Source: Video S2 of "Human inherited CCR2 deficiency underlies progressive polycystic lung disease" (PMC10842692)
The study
The authors examine children with lung disease and recurrent infections who carry variants in both copies of CCR2, a monocyte receptor for the chemokine CCL-2, and test what the variants do to their cells.

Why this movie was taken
It is part of a live migration assay on human CD14+ blood monocytes, from either a healthy control or patient P2 (homozygous CCR2 variant); which donor is shown here is unsure. Cells were loaded into wells of a fibronectin-coated PDMS microdevice that confines them in two dimensions, and medium with 20 ng/mL CCL-2 was added to wells just before filming. Single panel: grey is transmitted light; red is presumably the nuclear stain (dye not named). The regular grid of circles appears to belong to the device. 10X objective, one frame every 1.5 min as stated in the methods; no clock or scale bar. The side of the CCL-2 source is not stated.

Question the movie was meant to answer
How do these monocytes move in a CCL-2 gradient, and do their paths have any preferred direction?

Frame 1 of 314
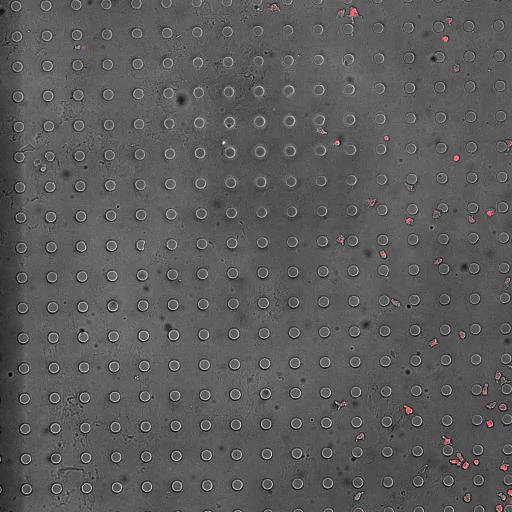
These are human CD14+ blood monocytes, crawling cells that normally leave the blood for sites releasing CCL-2. CCL-2 binds CCR2, a Gi-coupled receptor. In monocytes and other leukocytes, stronger signalling on the side facing the source biases actin assembly there, while myosin contracts the rear, so the cell polarises and climbs the gradient. Here the cells are held in a thin, fibronectin-coated space, with the regular circles probably being pillars that hold up its roof. Fibronectin offers integrins a grip, and confinement helps cells crawl even without guidance, so movement alone will not prove CCR2 function. The test is whether paths share a direction, which a cell with defective CCR2 should struggle to achieve.

At the start, the monocytes are scattered along one side of the chamber, densest in one corner, and the opposite half is nearly empty. They probably entered from the populated side, leaving open ground ahead. Many are already spread, angular or elongated, with protrusions, so adhesion and actin remodelling are under way, but their long axes share no obvious orientation. Others are compact and round with intense presumed nuclear stain; these may be unspread, or dying with condensed chromatin. A single frame cannot show direction, and neither donor nor source side is known.

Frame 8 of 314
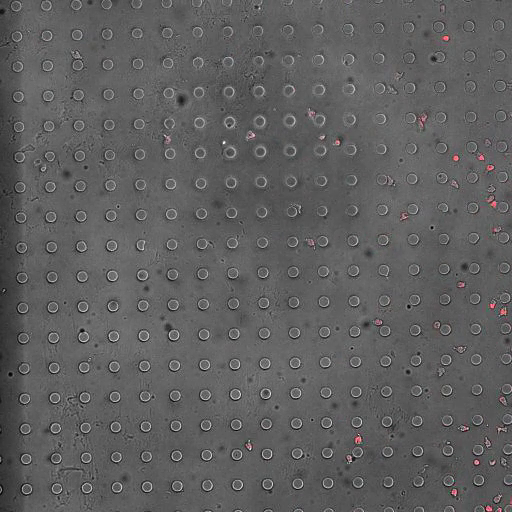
Most spread monocytes are already crawling fast, and the populated edge is breaking up as several head into the open ground. One appears to cross about five pillar spacings of nearly empty space in roughly 10 min, and another follows behind it, though identities are less certain where cells jump several body lengths between frames. The cells keep changing outline as they go, consistent with amoeboid crawling, in which actin pushes the front and myosin retracts the rear, probably without lasting strong adhesion.

Direction is mixed. One strongly stained cell advances, then turns back, and another crosses the opposite way, so polarity is being rebuilt within minutes. Some outward bias is visible, but cells spreading from a crowded side into empty space produce that by random walking too, so CCR2-guided chemotaxis is not yet shown.

The compact, intensely stained round cells have stayed in place, which favours the earlier suggestion that they are unspread or dying.

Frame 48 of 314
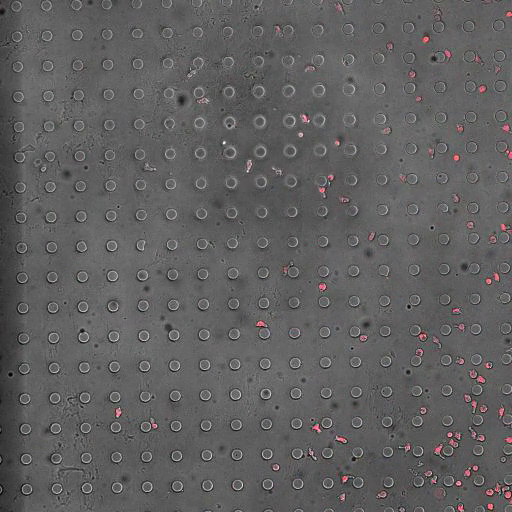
Over this hour, more monocytes enter from the populated side than leave, and the number in view roughly doubles, with most of the gain along that edge and in the crowded corner. The cells spread as scattered individuals, not as a coherent front. Some had already reached the far third within the first ten minutes or so, yet only a few occupy it now, so early arrivals have turned back or left the field.

Speed is not limiting: most cells change place between frames, and isolated crawlers cover about 0.8 of a pillar spacing in 1.5 min. Their steps point away from the entry side (about 30%) hardly more often than toward it (26%), so fast motility is running without detectable guidance. A gradient may not yet have formed, or these cells may not be reading it.

Shapes still alternate between elongated and compact, but more cells in the crowded corner now look rounded, and presumed nuclear stain is stronger in many, perhaps through continuing dye uptake. One bright round cell near the entry side shifts after about 40 min at rest, with a crawling neighbour against it, so it may have been pushed; another stays exactly in place.

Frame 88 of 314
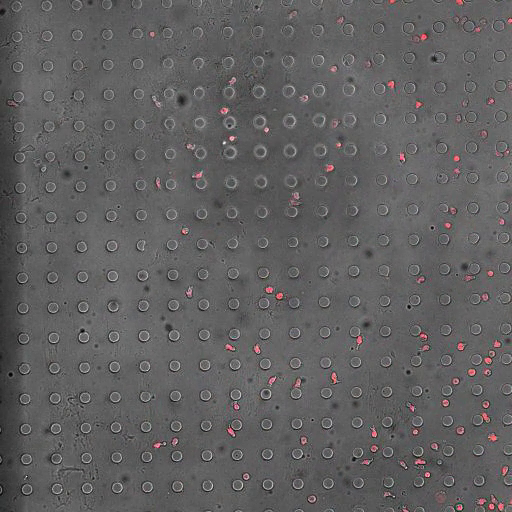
The monocyte population is dispersing: over this hour the middle third roughly doubles, to a little over 30 cells, while the total rises only modestly and the entry side stops filling. The crowded corner packs more tightly at first, over 20 to 30 min, then loosens into spaced individuals. Such thinning with distance is expected from repeated turning, and the crawlers' steps support it, since they point outward and back about equally often. Little builds up in the far third, though single cells keep visiting it, so persistent attraction to that side is unlikely. The loosening also weakens the idea that an entry-side source holds cells there.

The cells are also slowing. A typical crawler now covers about 0.6 of a pillar spacing per frame, where it covered 0.8, and only about half of all cells move between frames. Firmer adhesion to fibronectin, fading activation, or stress from dye and light could each do this.

Two states now coexist. Many cells in the middle are elongated, with a broad body and thin tail, as in polarised crawling, while many near the entry side are compact and brightly stained. One such bright, round cell appears to spread and shift within about 10 min, so rounding is probably often a pause; others stay fixed. Mid-chamber cells that were faint before now stain clearly, consistent with continuing dye uptake or replacement by stained arrivals.

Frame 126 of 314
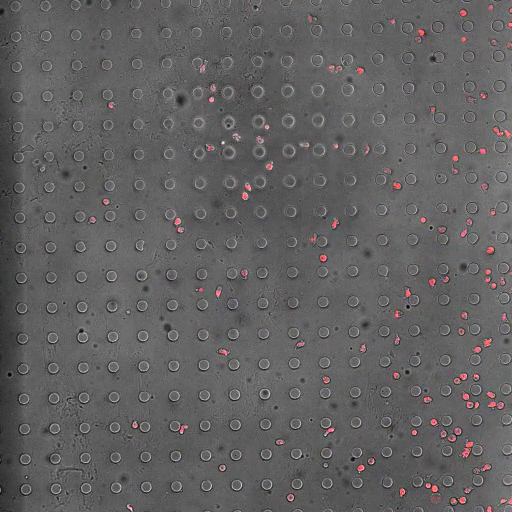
The monocytes keep moving, but their distribution has nearly stopped changing: over this hour the middle third holds roughly 30 cells at both ends, the entry side gains slightly, and the far third rises to nine or ten before falling back to about five. Most positions turn over, so the plateau is not general arrest. Outward and return movements roughly balance, and crawlers' steps show no preferred direction, as expected from cells that often rebuild polarity in new directions. Strong sustained guidance toward the far side becomes less likely.

Motility keeps falling. Typical steps shorten to under half a pillar spacing per frame, and about nine cells hold their places all hour, twice as many as in the hour before.

Rounding is no longer mainly an entry-side state. One mid-chamber cell appears within the first 20 min, then stays compact at the same spot for over 35 min, and more of its neighbours are now short and rounded. Among the round cells near the entry side, one holds its place all hour, while two beside it leave theirs after about half an hour. These mixed fates fit pauses of varying length, probably with weaker polarity; stress from dye or confinement could contribute.

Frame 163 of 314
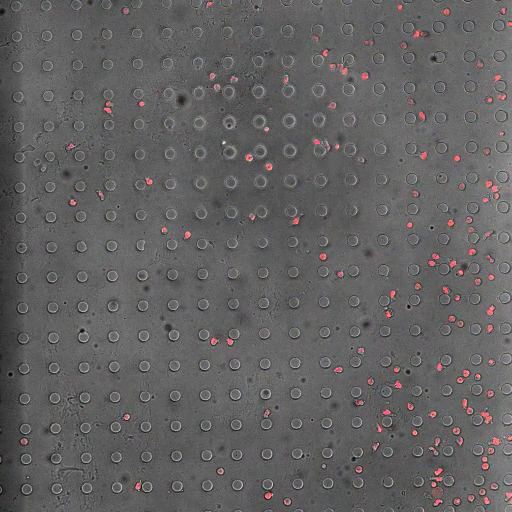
The monocytes resume slow spreading, so the earlier plateau was a temporary balance, not a settled distribution. Over these 55 min the far third rises from about five cells to about twelve, the middle stays near 30, and the entry side also gains. New arrivals probably replace cells moving through the middle. Cells also fan out from the crowded corner toward it, again as individuals. Steps point outward only slightly more often than back (about 31% against 24%), so random turning with continued entry is enough to explain this, although weak guidance remains possible.

The population is also splitting by motility. The cells that hold their places for the whole interval double, from about nine to about seventeen, and half of these are in the middle, among neighbours that come and go. One entry-side cell shifts only about a body length despite repeatedly changing outline, so protrusion is not always converted into travel; strong adhesion or unstable polarity could explain this. One cell near the far wall stays compact for the last 18 min or so, showing that pausing is not limited to crowded areas.

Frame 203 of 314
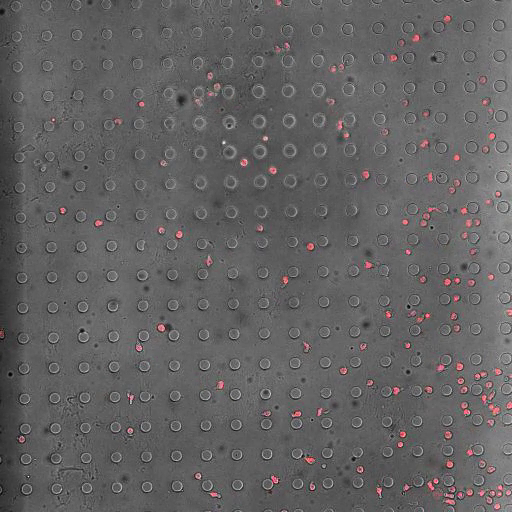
The monocyte population settles back into a near balance over this hour, so the renewed spreading was short-lived. The far third holds near a dozen cells at both ends and the middle stays near 30, while crawling individuals exchange places. The crowded corner packs to about half again as many cells by mid-hour, many of them rounded, then gives most of that gain back, while the edge away from it thins slightly. Because this packing is local and brief, fresh entry plus frequent pausing explains it better than a gradient pulling cells back along the whole side.

The split in motility deepens. Only about a third of cells now move between frames, with typical steps of about a third of a pillar spacing, and about 25 hold their places all hour. Elongated, tailed cells are still crossing the middle, so polarised crawling continues. By contrast, three far-third cells and several compact mid-chamber cells shift little, and an entry-side cell that keeps changing outline remains in place. Failure to travel thus occurs at both high and low density; weak polarity, firm adhesion or declining health could each cause it.

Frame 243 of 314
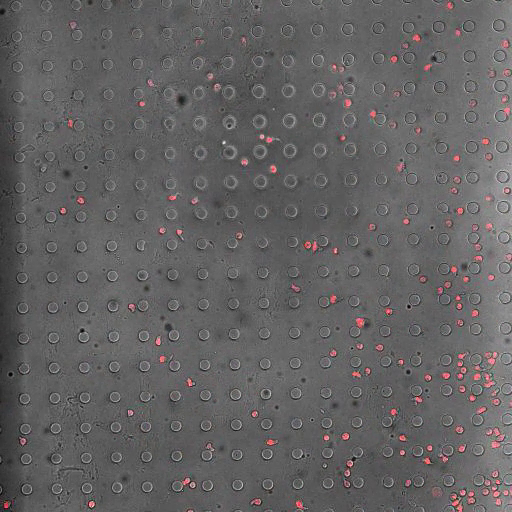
The monocytes stay in near balance for another hour, and the crawling hidden inside it is starting to lean one way. The far third holds about a dozen cells or slightly more and the middle about 30, while the entry side gains a few. Yet steps of isolated crawlers now point away from the entry side about 35% of the time and toward it 19%. The excess comes mainly from the first half of the hour, so a lasting bias is not yet secure. Weak guidance is the simplest reading if it persists, because random turning spreads a population without biasing single steps this much. Elongated, tailed cells still share no orientation, so shape alone hides the lean. The crowded corner stays dense although its cells keep rearranging, so it is more likely a region of exchange and fresh entry than a fixed aggregate.

The motility split is firmer. About 25 compact, stained cells, from the far third to the entry side, hold their places while neighbours come and go, so local crowding or a device-wide block cannot explain their arrest. Of two neighbouring mid-chamber cells, one has now stayed put for about three hours and the other for about two; for them, "pause" looks too mild. Firm adhesion, lost polarity or poor viability remain possible, since the stain's viability meaning is unknown.

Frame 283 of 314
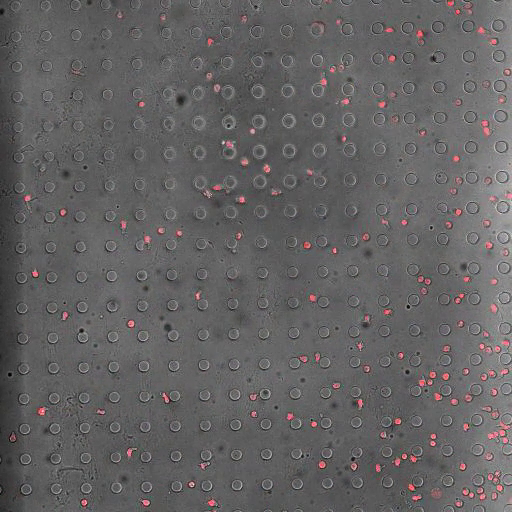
The crawling monocytes now share a direction: away from the entry side. Nearly half of the steps by isolated crawlers point outward and only about one in eight points back, and many cells trail a thin tail behind them as they cross the middle and far thirds. The lean is at least as strong in the sparse far third as near the entry side, so crowding behind the cells is unlikely to be the whole cause, and random turning down this density slope would give a much smaller bias. Guidance toward the far side, perhaps by CCL-2 as a gradient builds up, is the likeliest reading; flow or another attractant is not excluded, although the resting cells are not carried along. The far third rises from roughly a dozen to nearly twenty, mostly in the last 20 min or so, while the middle stays slightly above 30. Its gain is modest because some cells also turn back or leave. The crowded corner loosens as its packed cells separate into spaced individuals.

Guidance acts on a minority. Only about a third of cells move between frames, and roughly 30 compact cells remain where they were, including the mid-chamber pair, now for about four and three hours. One of these two shifts by under a body length, so it may be pushed or retain weak contractility. Their arrest beside freely crawling cells points to a difference in cell state, such as lost polarity, firm adhesion or poor viability, rather than missing chemokine guidance alone.

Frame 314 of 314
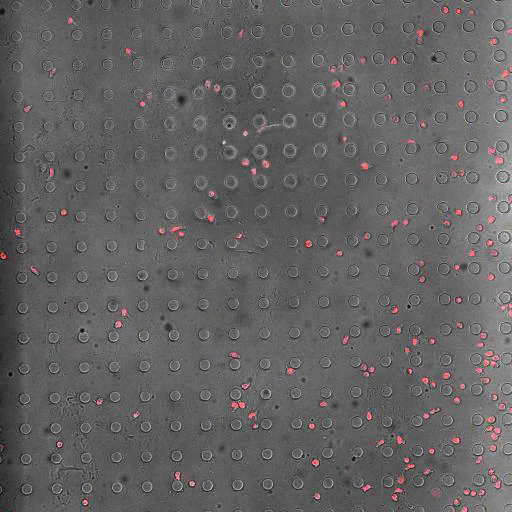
The outward lean of the crawling monocytes holds to the end of the recording. Over these 46 min about 43% of isolated crawlers' steps point away from the entry side and 12% toward it, though the lean may weaken in the last 20 min. The far third keeps nearly twenty cells and the middle slightly above 30, while some crawlers turn back or leave at the far edge. The late gain I called modest therefore lasts, and density still falls with distance from the entry side. Random turning can produce that slope, but not the persistent bias in single steps, so some guidance away from the entry side is likely. Whether CCL-2 acting through CCR2 provides it cannot be read here, since neither source side nor donor is known.

One crawling cell becomes tethered to a pillar. In the middle of the chamber it first wraps around the pillar, then keeps one end there for about 25 min while its body stretches, shortens and swings to new directions, ending extended across nearly one pillar spacing to the next pillar. Its front still protrudes and pulls, so a firmly adhering rear that myosin cannot release is the likeliest cause. Some 30 to 40 compact cells, including several in the uncrowded far third, hold their places, so the motility split persists; their viability remains unknown.

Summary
Monocytes crawl by pushing the front with actin and retracting the rear with myosin. A CCL-2 gradient sensed through CCR2 can orient that cycle, while confinement and fibronectin can support crawling without guidance. At the start, the cells lay mostly along one side, with the far third nearly empty. Within 10 min, several crossed open ground and some turned back. Entry roughly doubled the number in view by 70 min. The middle filled by about 2.2 h, then held near 30 cells while individuals kept exchanging. The far third rose stepwise, from a few cells at 70 min to about twelve at 4 h and nearly twenty at 7–7.8 h. Two slower changes ran underneath. Motility fell: typical steps shortened from about 0.8 to a third of a pillar spacing per frame by 5 h, and cells holding their place for an hour rose from two or three to about 30. And direction appeared late: steps were almost unbiased for 5 h, then, among cells still crawling, pointed away from the entry side about four times as often as toward it in the last two hours.

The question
The movie answers this partly. Movement began as fast, individual, shape-changing crawling with turns and no clear preferred direction (frames 1–203). From about frame 243 to the end, crawlers had a clear outward preference, including in the sparse far third, which random turning with continued entry does not produce. Guidance is therefore likely late in the assay, perhaps because a gradient needs hours to form; flow or another cue is not excluded. The paper's companion recording also shows a late lean away from its own populated side, stronger (about 60% of steps outward, under 10% back, after frame 203) and in cells that start slow and become more motile. The difference is consistent with one donor reading CCL-2 less well, but entry density also differs and neither movie names its donor. In another family, CCR2-deficient monocytes failed to migrate to CCL2 but responded to CCL5 (PMC12117283). Donor labels, source side and a no-gradient control are needed to tie the lean seen here to CCR2.

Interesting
1. Arrest accumulates beside crawling neighbours: one entry-side cell stays in place from frame 1 to 314, and the number fixed for an hour grows more than tenfold. This could mean lost polarity, firm adhesion or death. I am confident of the arrest, not its cause; the companion recording's cells become more motile over the same time, so time under the microscope alone does not explain it. Viability and caspase dyes, actin reporters and integrin blockade would separate these.

2. The cells lose speed hours before they gain direction. Early movement may be undirected stimulation of crawling (chemokinesis), which endpoint migration assays can mistake for chemotaxis (PMC8033042), and the later lean may be true guidance. Confidence is good for the change in behaviour, low for its cause. Imaging a fluorescent tracer for the gradient, with uniform CCL-2 and a CCR2 blocker as controls, would test it.

3. Late in the assay, one cell stays held at one pillar for about 25 min while its body swings around it, and ends stretched to the next pillar (frames 295–314). Its rear is probably held by adhesion while the front pulls. Confidence is good that it is one cell, moderate for adhesion. Faster, higher-magnification imaging with myosin inhibition, integrin blockade or pillars without fibronectin would test this.

